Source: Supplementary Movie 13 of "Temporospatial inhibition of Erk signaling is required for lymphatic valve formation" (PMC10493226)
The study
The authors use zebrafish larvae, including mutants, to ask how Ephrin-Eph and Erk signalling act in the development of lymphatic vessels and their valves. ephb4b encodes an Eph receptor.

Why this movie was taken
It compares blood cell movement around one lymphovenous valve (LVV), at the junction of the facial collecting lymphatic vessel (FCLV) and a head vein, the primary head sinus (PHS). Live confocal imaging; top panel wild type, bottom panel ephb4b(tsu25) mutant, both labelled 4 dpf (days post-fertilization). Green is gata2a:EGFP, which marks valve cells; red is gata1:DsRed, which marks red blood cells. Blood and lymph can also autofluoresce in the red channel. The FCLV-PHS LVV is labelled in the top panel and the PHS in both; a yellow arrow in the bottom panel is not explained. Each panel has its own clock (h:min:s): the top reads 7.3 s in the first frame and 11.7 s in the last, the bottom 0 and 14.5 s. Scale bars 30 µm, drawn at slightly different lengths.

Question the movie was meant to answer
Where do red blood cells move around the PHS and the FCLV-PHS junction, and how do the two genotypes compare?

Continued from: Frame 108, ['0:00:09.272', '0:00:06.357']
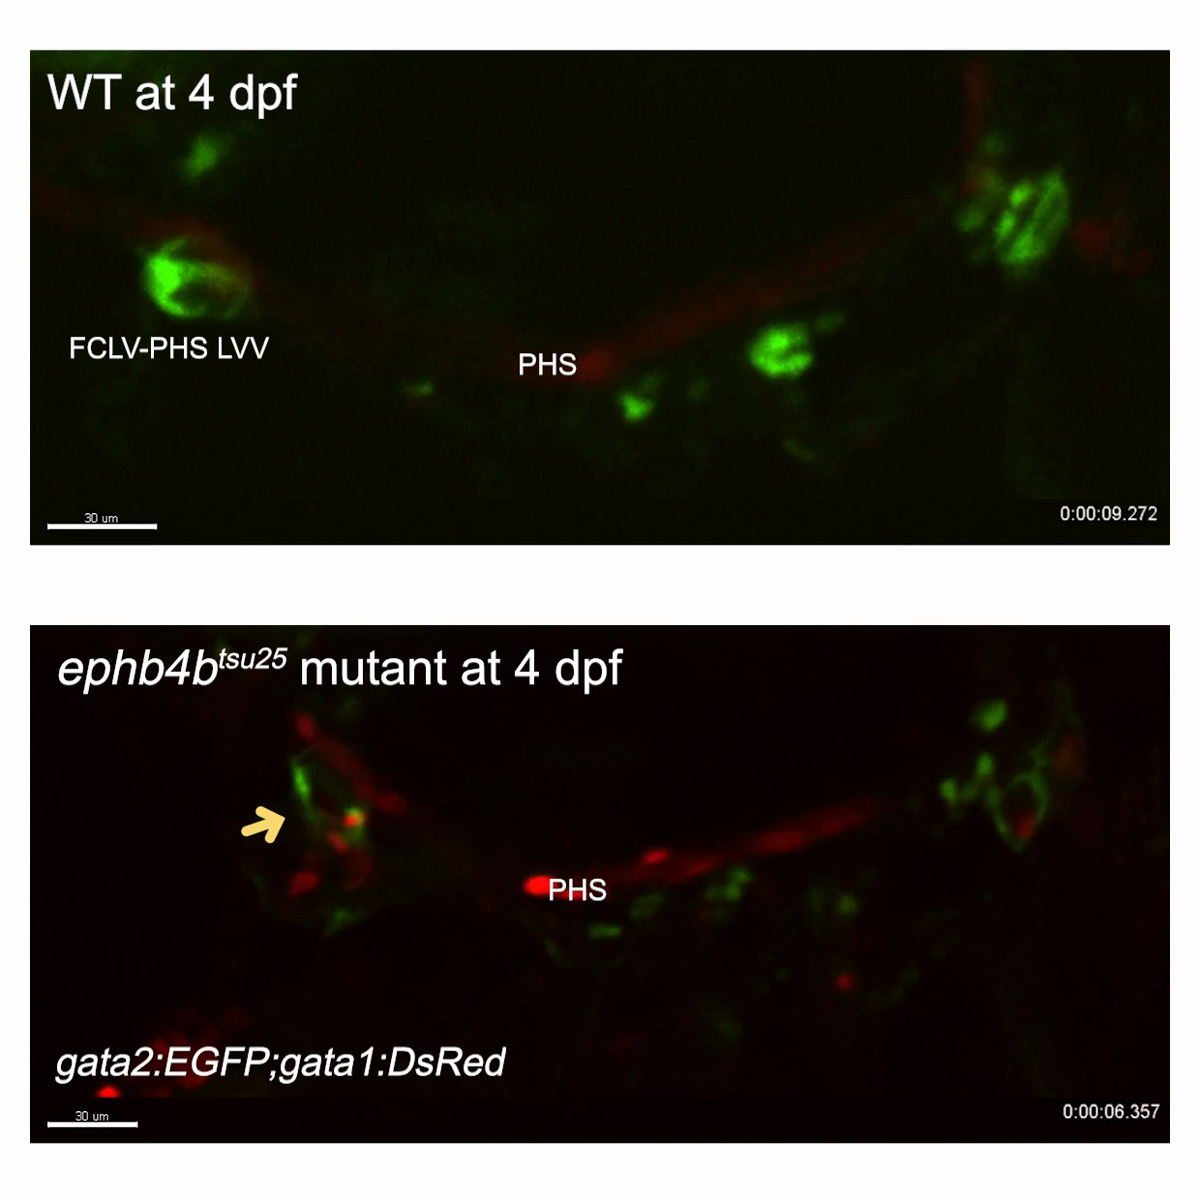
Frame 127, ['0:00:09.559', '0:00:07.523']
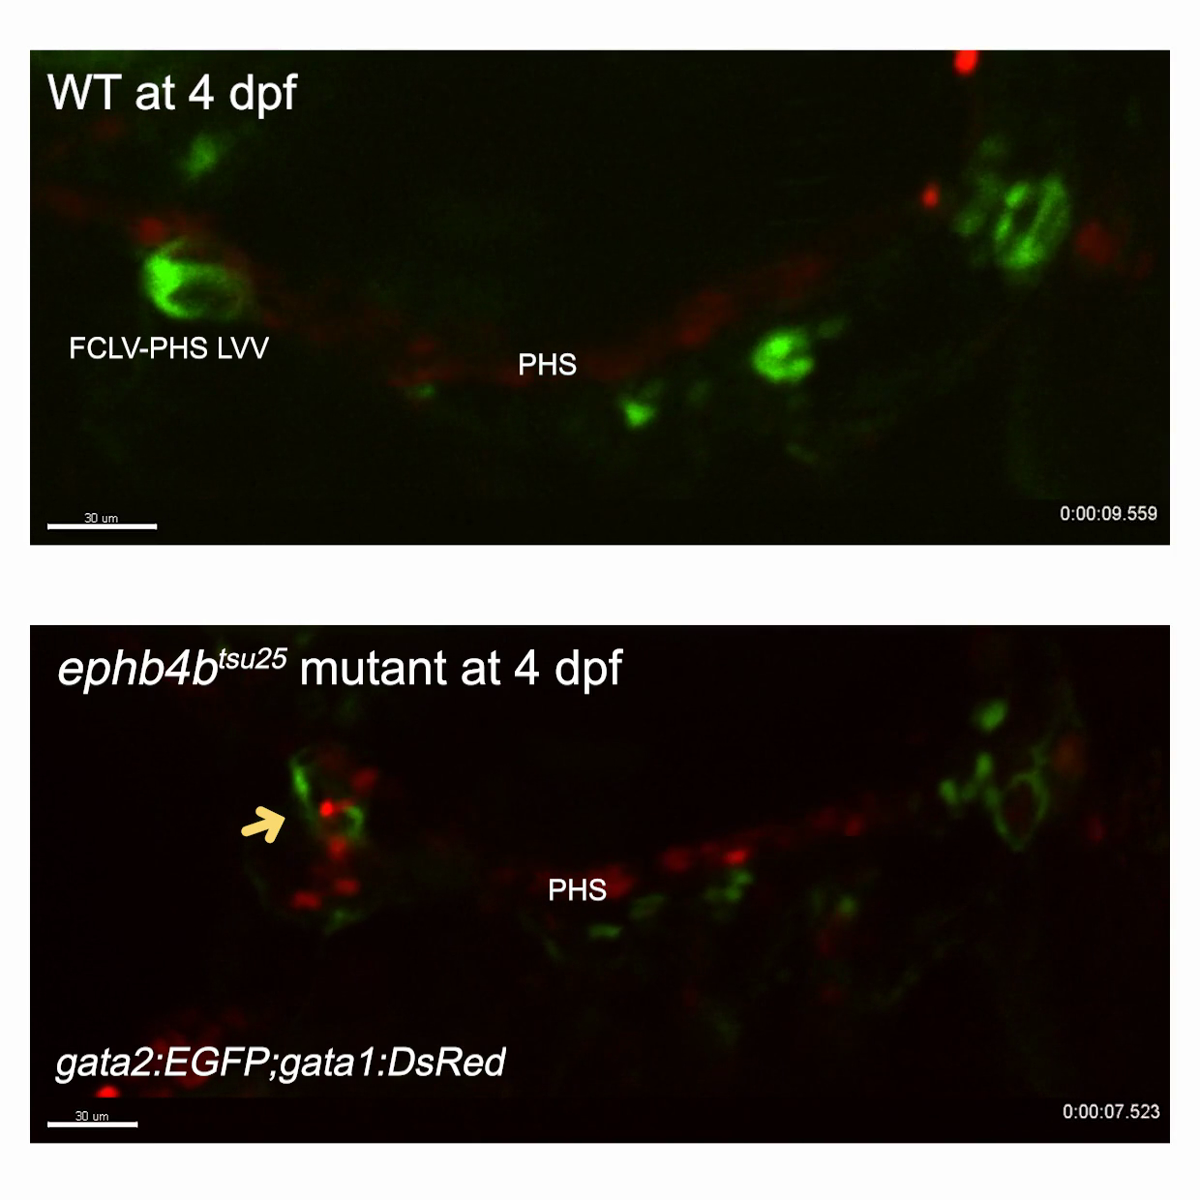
In wild type, the red cells reveal the heartbeat: a bright PHS cell probably travels about 40 µm, then 20 µm, then almost nothing in successive 0.07 s steps, as the PHS stream breaks into separate cells by 9.56 s. Similar slow phases came near 7.7, 8.15, 8.65 and 9.1 s, so flow slows about every 0.45 s, roughly 130 beats per minute. Most blood stays on the valve's outer rim, but a small DsRed spot appears in the middle of the hollow at 9.34 s, while the PHS streams, and is gone at 9.42 s. A cell may have dipped into the cup's venous side or passed just above or below it; none is seen beyond the cup.

In the ephb4b mutant, a red cell can now be followed into the gap: it lies high between the strips at 6.50 s, moves about 12 µm to the gap by 6.59 s, and stays until 6.66 s. It is gone at 6.73 s, when the pocket jerks toward the valve and dims for one time point, as it also did at 6.43 s; the deep pocket cell returns to its place each time. At 7.31 s DsRed stretches through the gap, and by 7.38 s new cells lie at the gap and in the pocket. Another follows, moving about 8 µm down to the opening by 7.45 s and resting there at 7.52 s. The strips' far surroundings barely shift. The first entry comes during slow flow, so my suggestion that fast flow drives entry is too simple.

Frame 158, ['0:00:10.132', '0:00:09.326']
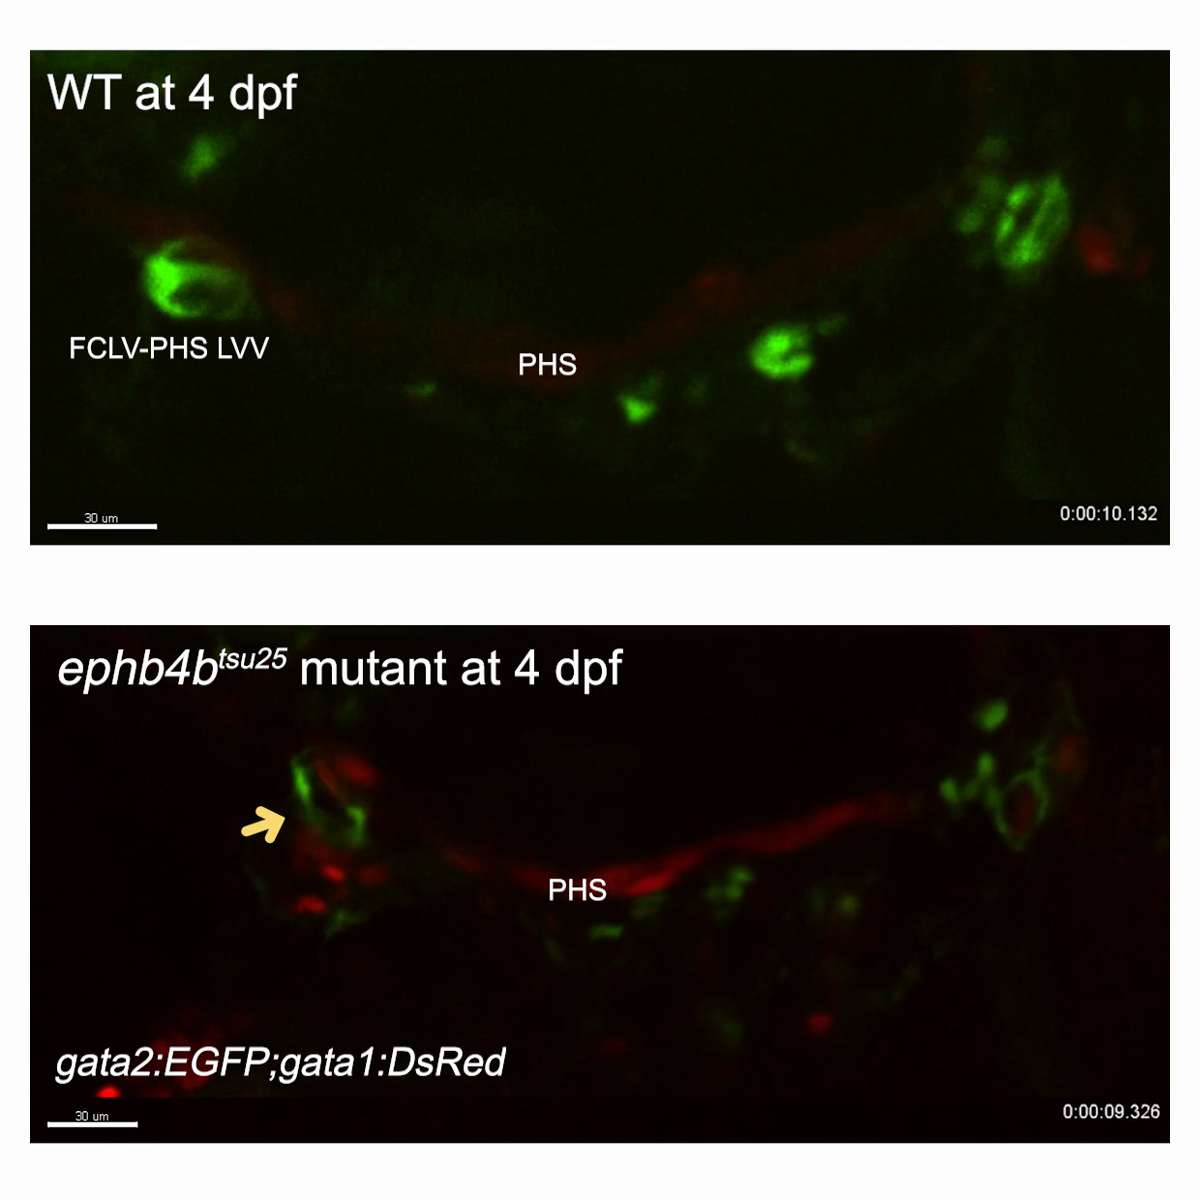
In the ephb4b mutant, a red cell creeps through the valve, and the pocket beyond then falls quiet. After a one-time-point jolt at 7.67 s, a DsRed cell lies in the hollow at 7.74 s and moves about 11 µm toward the pocket by 8.10 s, slowing and dimming in the gap, where it can be followed at every step. At 8.17 s the pocket's outline jerks about 4 µm toward the valve while the far EGFP ring stays put. By 8.24 s the creeping cell's signal probably lies just past the gap and another bright cell has appeared deeper in the pocket. From then until 9.33 s the pocket's cells shift by less than 3 µm and the hollow is mostly clear, although PHS blood alternates between stream and separate cells over more than two heartbeats. A bright cell at 9.04 s stays on the venous side of the strips. The heartbeat therefore does not by itself slosh cells across; leakage looks episodic, and retained cells were probably left in the lymphatic by earlier reflux.

In wild type, PHS blood keeps streaming past the cup and no distinct cell is seen in its hollow. A blurred PHS cell lingers at 9.99-10.06 s, matching the slow phase expected from the 0.45 s rhythm.

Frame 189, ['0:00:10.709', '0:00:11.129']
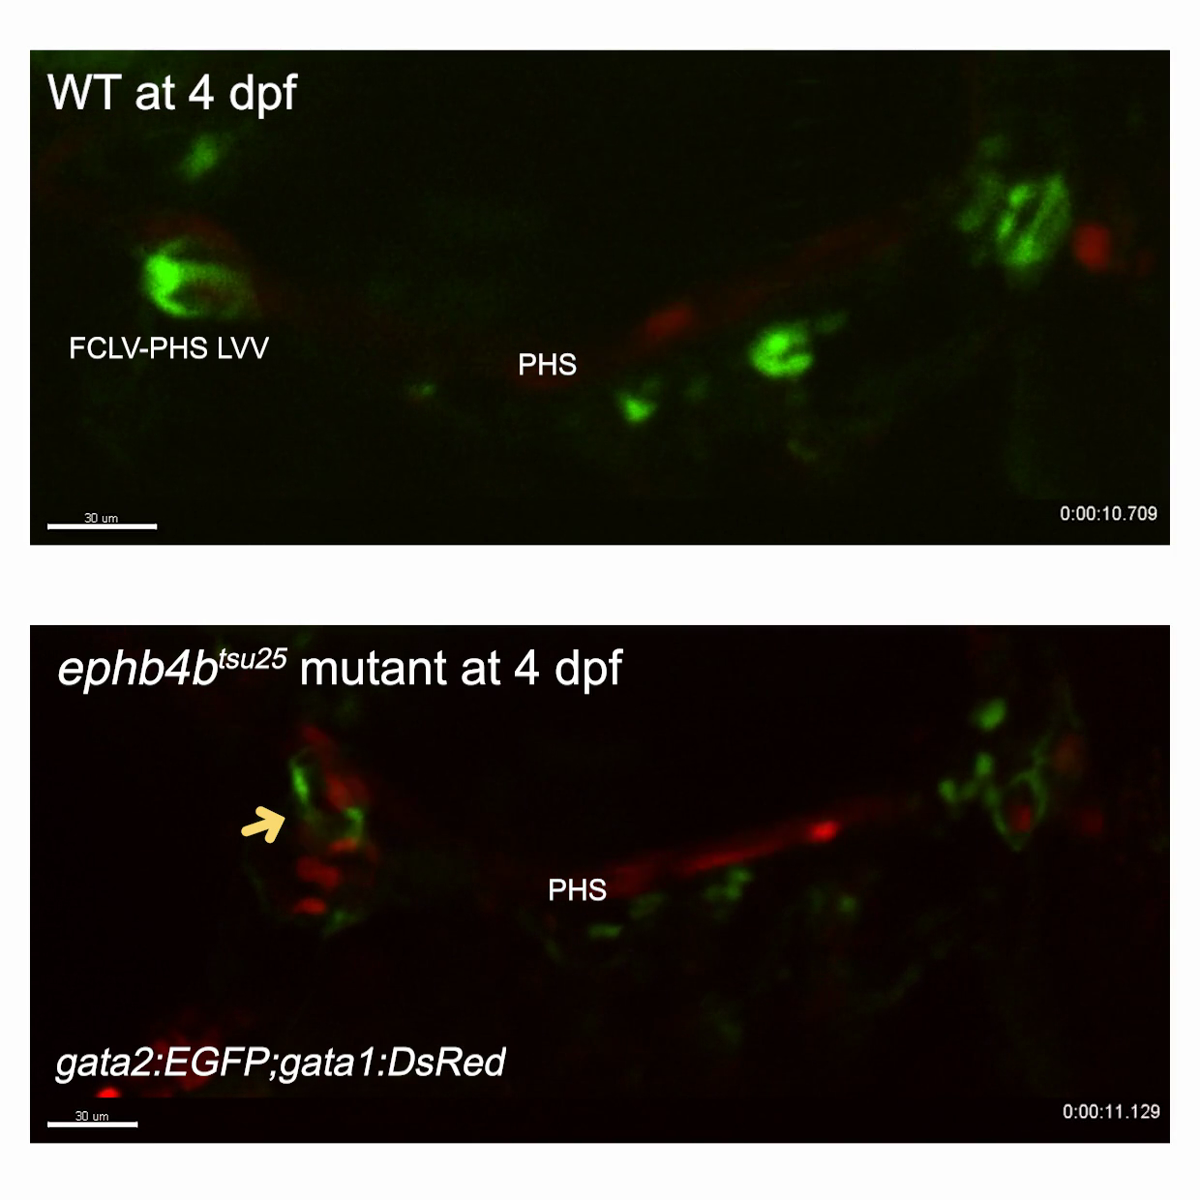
In the ephb4b mutant, red cells enter the valve again, so the quiet spell was only a pause. It ends abruptly at 9.98 s: the pocket's outline jerks about 3.5 µm toward the valve, DsRed fills the hollow and the pocket dims, although EGFP cells elsewhere hardly move. By 10.05 s some pocket cells have gone from places they had held for over a second, so this was real exchange as well as displacement. More cells arrive near 10.3 s, and one rests in the gap from 10.41 to 10.63 s. After another brief jolt at 10.70 s it probably moves about 6 µm to the pocket side by 10.84 s and stays. By 11.13 s red cells line up as a short stack from the gap into the pocket, while the deepest cell stays almost in place. Brief local squeezing, perhaps by nearby muscle, could open the way, but the movie does not show its cause. The PHS breaks into a beaded file at 10.77-10.84 s, then streaks again.

In wild type, a third cell follows the usual rim route: it probably covers about 40 µm in 0.07 s to reach the cup at 10.42 s, then only about 12 µm, slowing when the 0.45 s rhythm predicts. It is gone by 10.57 s. Faint DsRed lies in the hollow at 10.35-10.42 s and again at 10.71 s, too weak to tell a cell inside the cup from one just out of plane.

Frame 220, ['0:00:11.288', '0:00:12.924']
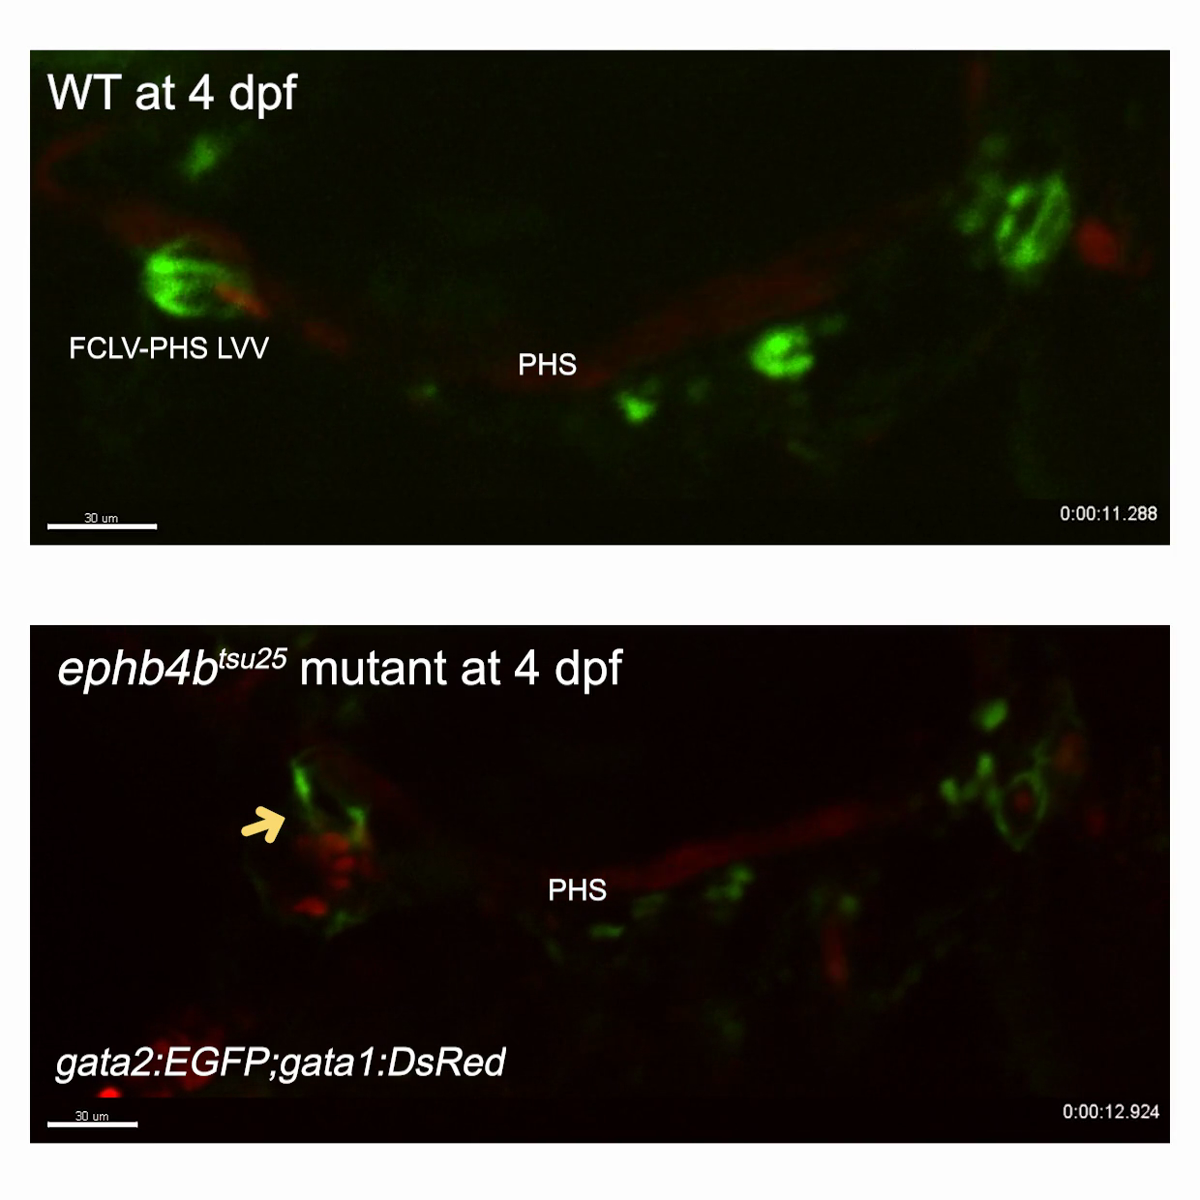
In the ephb4b mutant, red cells enter in one more brief event and then stay beyond or within the valve, as expected for blood stranded after reflux. At 11.20 s the pocket's outline jerks about 2 µm toward the valve and its cells dim for one time point. By 11.27 s new cells lie between the EGFP strips and in the gap, above the deepest cell, which returns to its place. The cell between the strips can then be followed as it creeps about 7 µm toward the pocket by 12.92 s, joining the cluster just past the gap, while the hollow behind it clears. No further jolt occurs and the other pocket cells hardly move, although the PHS beads and streaks through three or more heartbeats. Another bright cell at 12.64 s stays on the strips' venous side.

In wild type, a PHS cell travels about 35 µm in 0.07 s until 10.86 s, then nearly stalls to 10.93 s, again on the roughly 0.45 s rhythm. A DsRed patch lies in the hollow, toward its PHS-facing side, at 11.07 s and fades by 11.15 s. At 11.29 s, an elongated DsRed signal overlaps the cup's mouth, with another cell just downstream. Blood may thus reach the cup's venous side, but none appears beyond its closed end.

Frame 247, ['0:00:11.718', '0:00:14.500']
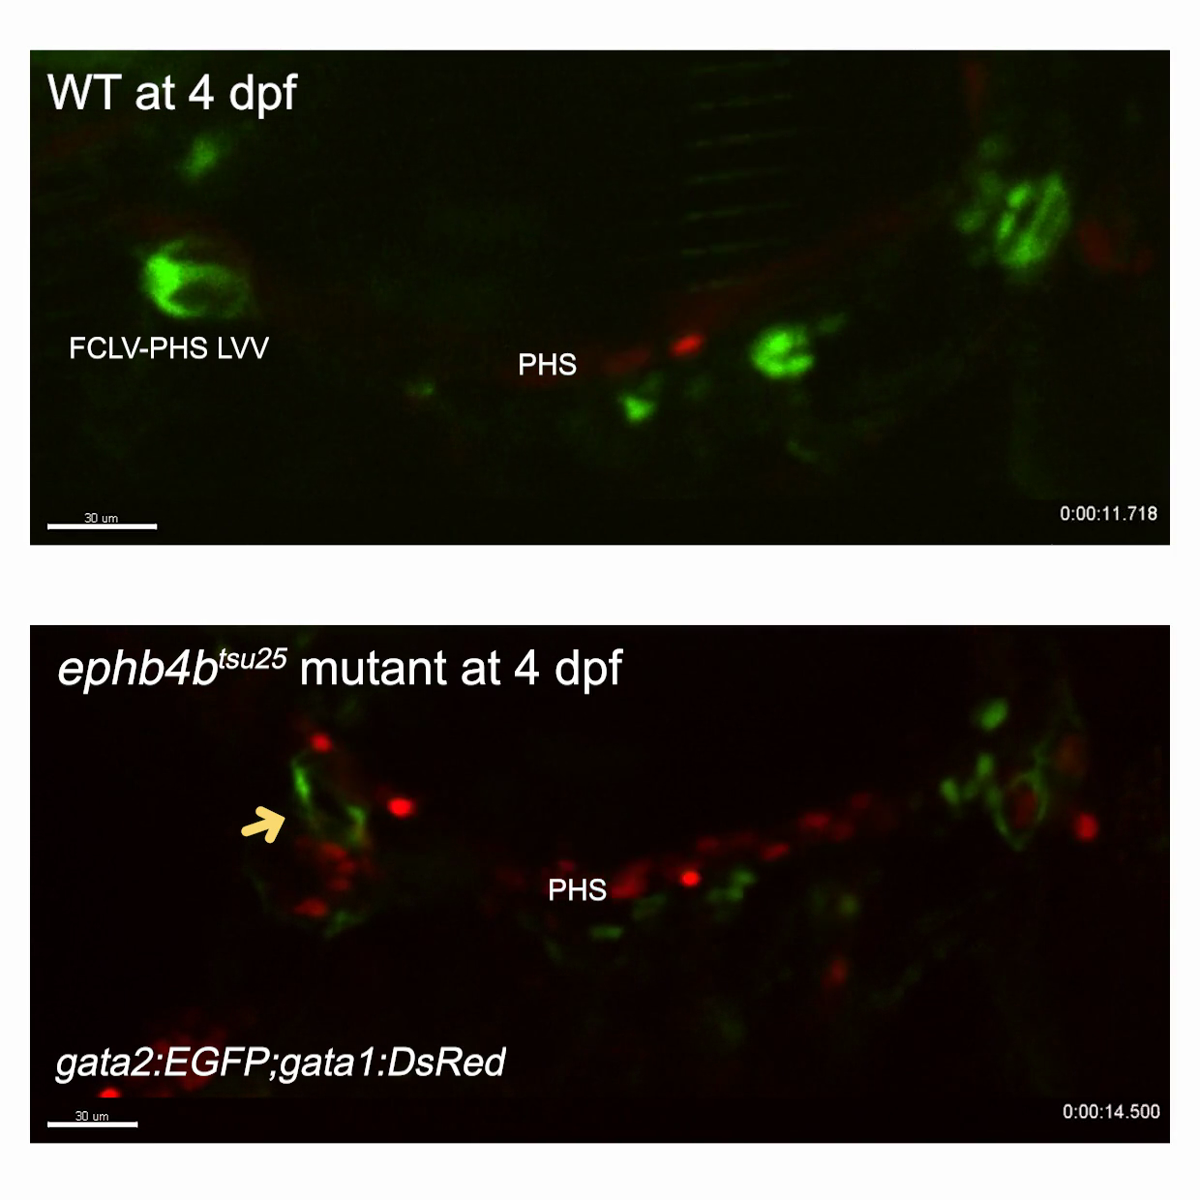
In wild type, a red cell probably reaches the valve's hollow during slow flow but is expelled toward the vein, so a competent valve may admit a cell to its venous side without letting it through. The arrowed DsRed cell overlaps the cup's inner edge at 11.36 s, moves about 6 µm deeper into the hollow by 11.43 s, and is probably the signal about 11 µm away at the PHS-facing mouth at 11.50 s, as PHS blood speeds up. It is brighter than the DsRed seen in the hollow at 9.34 and 11.07 s, so such visits seem to recur. The cell could instead pass just above or below the leaflets, or be leaving with lymph, but none is seen beyond the cup's closed end.

In the ephb4b mutant, several red cells remain in the pocket beyond the strips throughout 1.6 s, drifting by less than 3 µm, while venous cells pass alongside and the PHS alternates between stream and beaded file. The pocket and valve strips do not jolt in this time, and no new cell enters. Retention beyond the valve, versus prompt clearance in wild type, best supports venous reflux, though no single cell was followed from the vein to the depth of the pocket.

